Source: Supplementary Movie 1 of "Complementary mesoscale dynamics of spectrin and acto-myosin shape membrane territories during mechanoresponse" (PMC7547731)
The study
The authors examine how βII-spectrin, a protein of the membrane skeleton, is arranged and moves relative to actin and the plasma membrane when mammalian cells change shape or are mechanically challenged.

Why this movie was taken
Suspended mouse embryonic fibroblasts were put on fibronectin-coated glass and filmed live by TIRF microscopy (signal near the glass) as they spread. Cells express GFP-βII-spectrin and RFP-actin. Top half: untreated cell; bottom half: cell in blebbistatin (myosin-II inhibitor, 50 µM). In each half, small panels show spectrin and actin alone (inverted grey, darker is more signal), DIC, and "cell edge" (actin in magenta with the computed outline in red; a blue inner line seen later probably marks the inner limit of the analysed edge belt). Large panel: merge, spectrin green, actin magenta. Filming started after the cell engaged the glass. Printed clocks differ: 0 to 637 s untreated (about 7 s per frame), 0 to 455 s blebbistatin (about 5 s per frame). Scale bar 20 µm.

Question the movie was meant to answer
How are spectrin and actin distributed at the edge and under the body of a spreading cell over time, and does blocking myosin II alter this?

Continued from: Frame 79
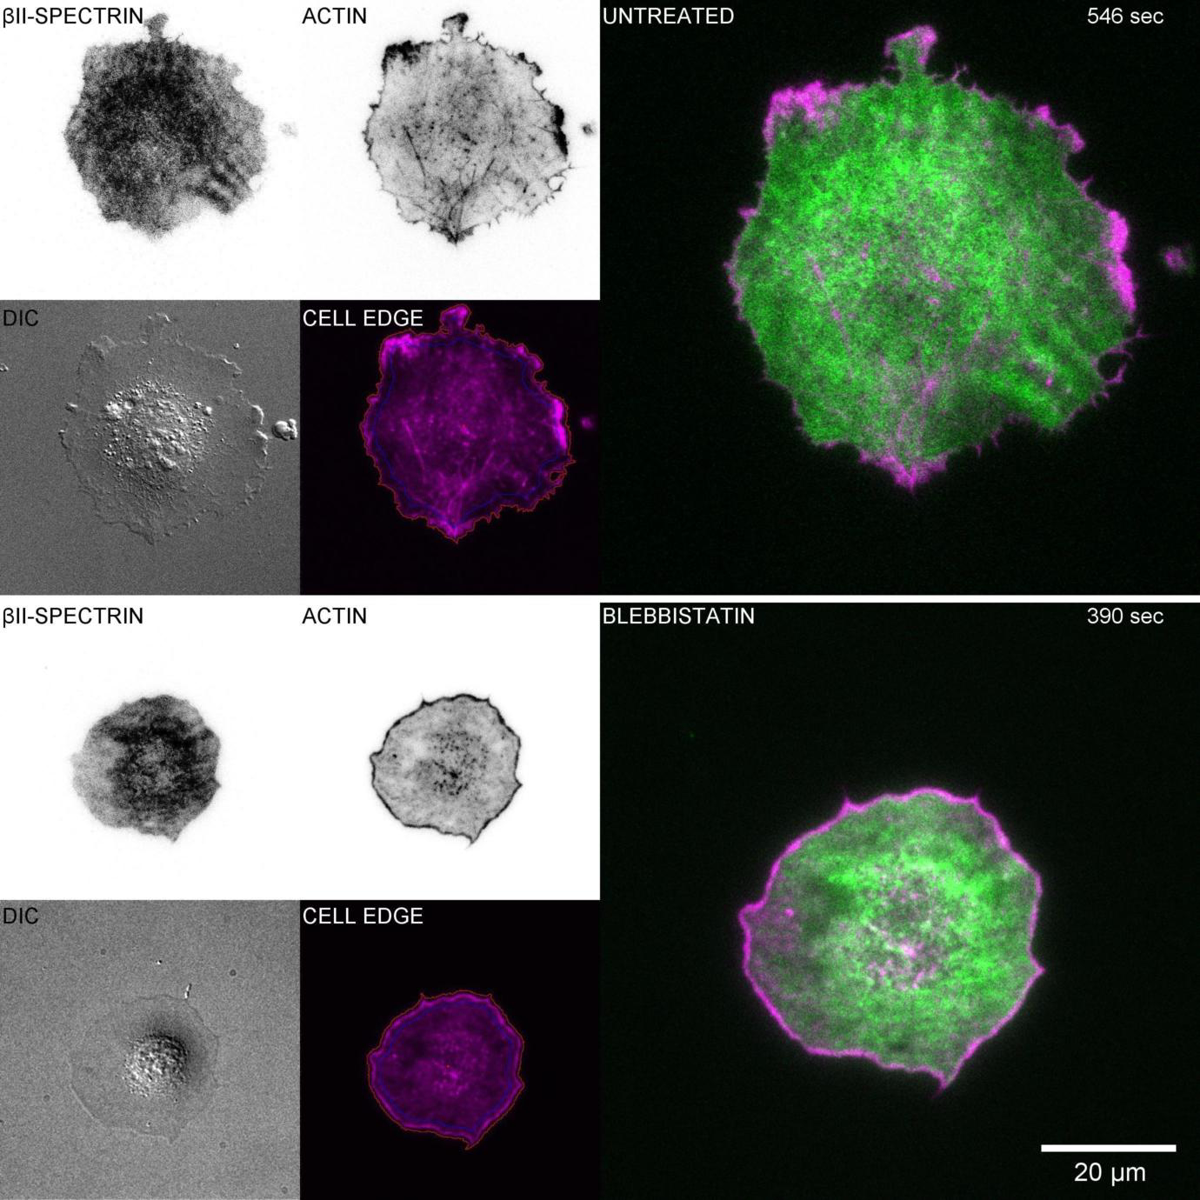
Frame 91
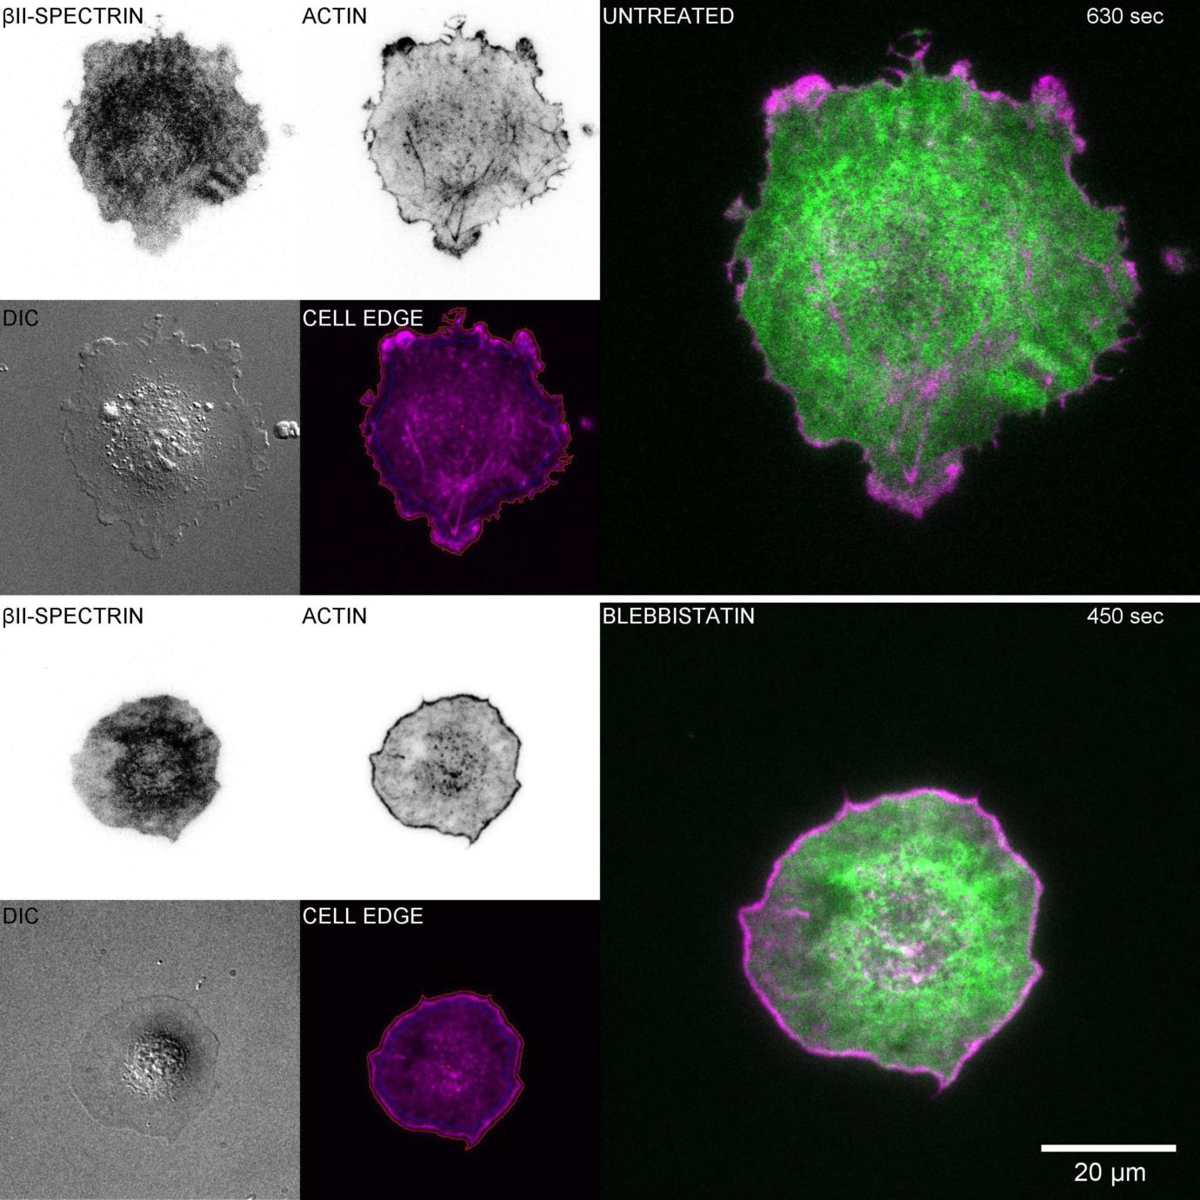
The untreated fibroblast turns its retracted tail back into a front. The small fringe at the tip widens into an actin-rich fan about 14 µm across that advances steadily, some 4 µm in 84 s, with only sparse βII-spectrin inside. Two straight actin bundles still converge near the old tip while the fan grows past them, so they are probably anchored at an adhesion there. Protrusion can thus restart where probable tension-bearing bundles end, making the tail reversible.

Elsewhere, the thick flank actin patch dwindles by about 602 s, leaving thin inner strands with spectrin close to the edge. The stalked pole lobe collapses to thin strands, probably retraction fibres, and loses most of its spectrin. Meanwhile an actin-dense lobe grows at the shoulder between them, and the patch across the pole condenses at its corner. Actin again leads and spectrin withdraws or fills in.

The blebbistatin cell keeps its outline and continuous thin actin rim. Its flank remains dimmer in spectrin than the opposite side, and the slow filling there has nearly levelled off. Spectrin zoning therefore forms in blebbistatin, whereas these cycles of retraction and renewed protrusion do not. This is one cell filmed for less time, and neither myosin activity nor the drug's remaining potency is measured.

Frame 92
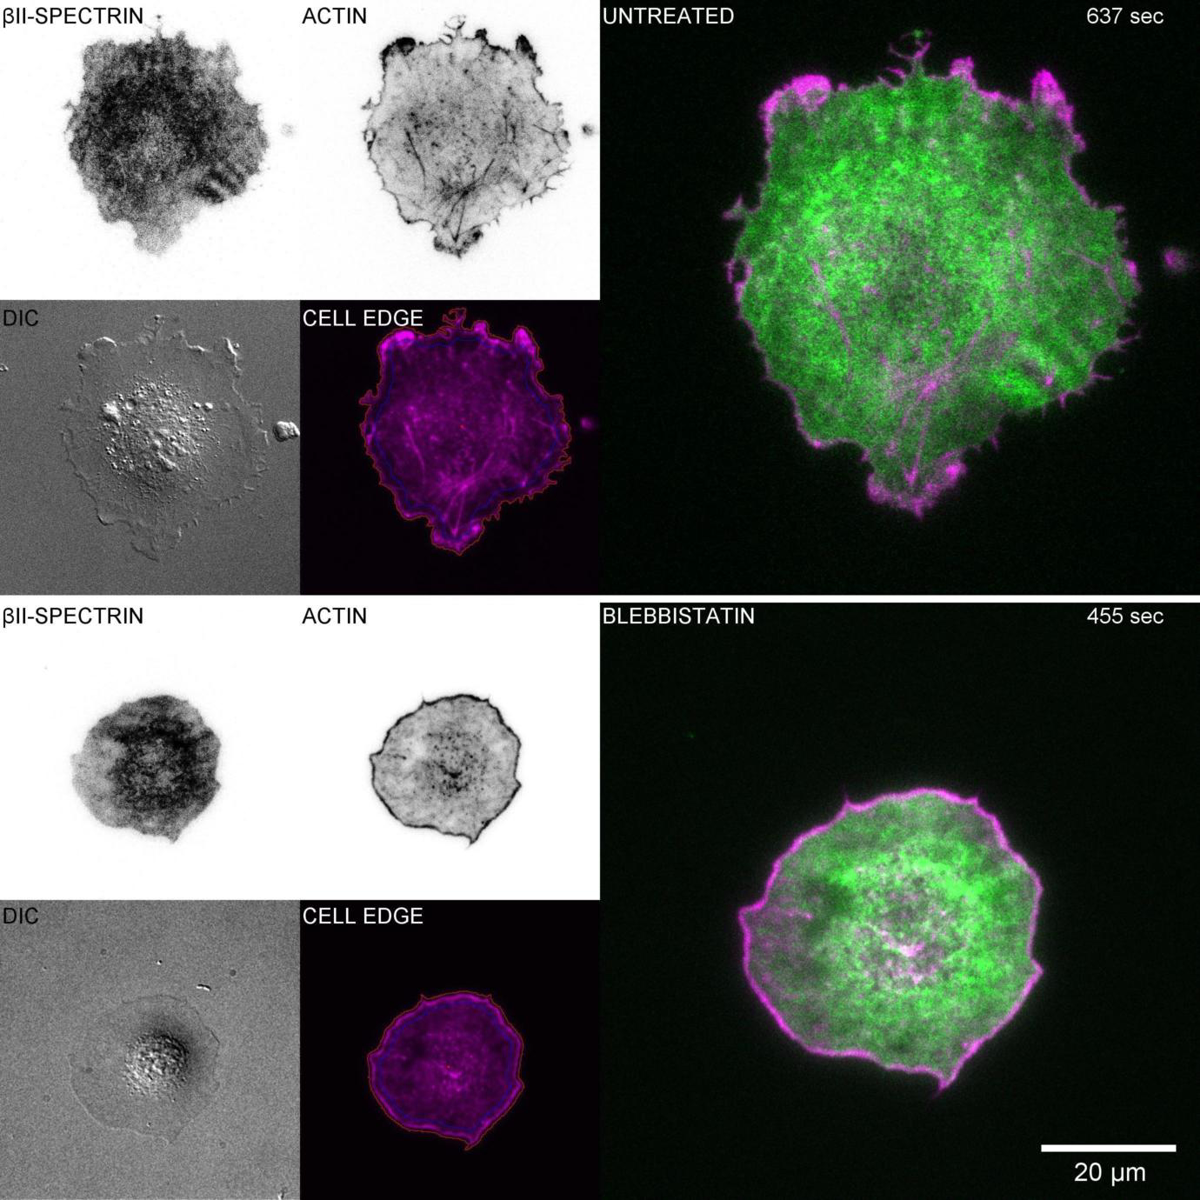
Over these last 7 s the untreated fibroblast barely changes its outline, and the regrowing fan at the old tail neither advances nor retracts clearly. Its actin looks patchier, but one frame cannot show whether protrusion is ending. The two straight bundles still converge at its base, and βII-spectrin inside remains sparse. The actin-dense lobe at one upper shoulder tapers slightly, perhaps as its ruffle folds.

The flank spectrin bands keep their pattern, with no more change than between earlier consecutive frames. Their stability, and the slightly higher actin in the spectrin-poor stripes, fit a patterned cortex better than membrane folds that merely shift in height, though a fold carrying extra actin cannot be excluded.

The blebbistatin cell is unchanged, keeping its thin actin rim and its dimmer flank. The film therefore ends with spectrin still largely behind freshly protruding actin in the untreated cell, and with zoning present but little edge turnover in blebbistatin.

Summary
A fibroblast spreading on fibronectin pushes its membrane out with polymerising actin, while βII-spectrin lines the cortex behind. From 0 to about 60 s, the untreated cell spread nearly all round, with spectrin expanding in step but sparse in the actin belt. From 91 s growth slowed and narrowed to one flank and the lower pole; elsewhere the edge became spiky and spectrin came close to the rim. The lower lobe extended until about 252 s, narrowed into a tail and retracted, mostly by 378 s. Elsewhere actin filled gaps and formed ruffles before spectrin, by about 30 s in one gap, and by 630 s the tail had regrown an actin fan. Myosin II probably drove the narrowing and retraction. The blebbistatin cell joined three lobes into a disc by 65 s and reached about 44 to 46 µm by 120 s. It then nearly held its outline to 455 s, with a thinning actin rim. In both cells spectrin near the glass kept brightening after fast spreading. Under the untreated body it roughly doubled from 91 to 210 s while actin rose by at most about a quarter, so settling onto the glass is unlikely to be the whole cause. In blebbistatin both signals rose by about half from 120 to 455 s, so settling remains possible there.

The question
Partly answered. Actin is densest at advancing edges, where spectrin is sparse; spectrin fills the basal cortex and nears the rim once protrusion stops. Frames at 0, 91 and 210 s (untreated) show this best. Under the body, spectrin is broad but often weaker centrally, where actin puncta appear. Zoning also forms in blebbistatin (0, 65 and 150 s), so strong myosin II activity is probably not needed to set it up. Later the treated cell lacks the untreated cell's tail, convergent bundles and renewed ruffles (330 and 455 s against 210, 462 and 637 s). A second blebbistatin cell in the same study's Supplementary Movie 3 likewise slows to a nearly fixed disc, but the untreated cell there also forms no tail in 290 s, so the tail is not a safe contrast. Few cells, different starting stages and unequal durations prevent firm attribution. Blebbistatin also loses activity under blue light (PMC4886532), and 50 µM can leave some stress fibres in other fibroblasts (PMC3396643). An abrupt step at 168 to 175 s in the untreated film, probably a refocus or short pause, makes speeds there unreliable.

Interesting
First, one flank of the blebbistatin cell fills with spectrin only slowly: its signal rises about 45% from 150 to 455 s, yet stays near 60% of the opposite side. Stopping protrusion alone therefore does not guarantee rapid filling. Myosin may help move or compact spectrin there, or the membrane may sit higher. The pattern is clear, the cause is not; a membrane marker, FRAP and a photostable inhibitor such as para-nitroblebbistatin would help.

Second, the untreated cell restarts protrusion at its retracted tail, where straight actin bundles converge (546 to 637 s). An adhesion under tension might promote local actin assembly. The regrowth is clear, the link speculative; image paxillin and Arp2/3, then cut the bundles by laser.

Third, spectrin forms bands on the flank after a ruffle spreads (462 s), which sharpen and persist to 637 s. Actin is slightly higher in the spectrin-poor stripes, whereas both signals dim together in the dark patch of the lower lobe (210 s). The bands are thus more likely a patterned cortex than height alone. I am moderately sure; interference or multi-angle TIRF with a membrane dye could separate height from spectrin density.

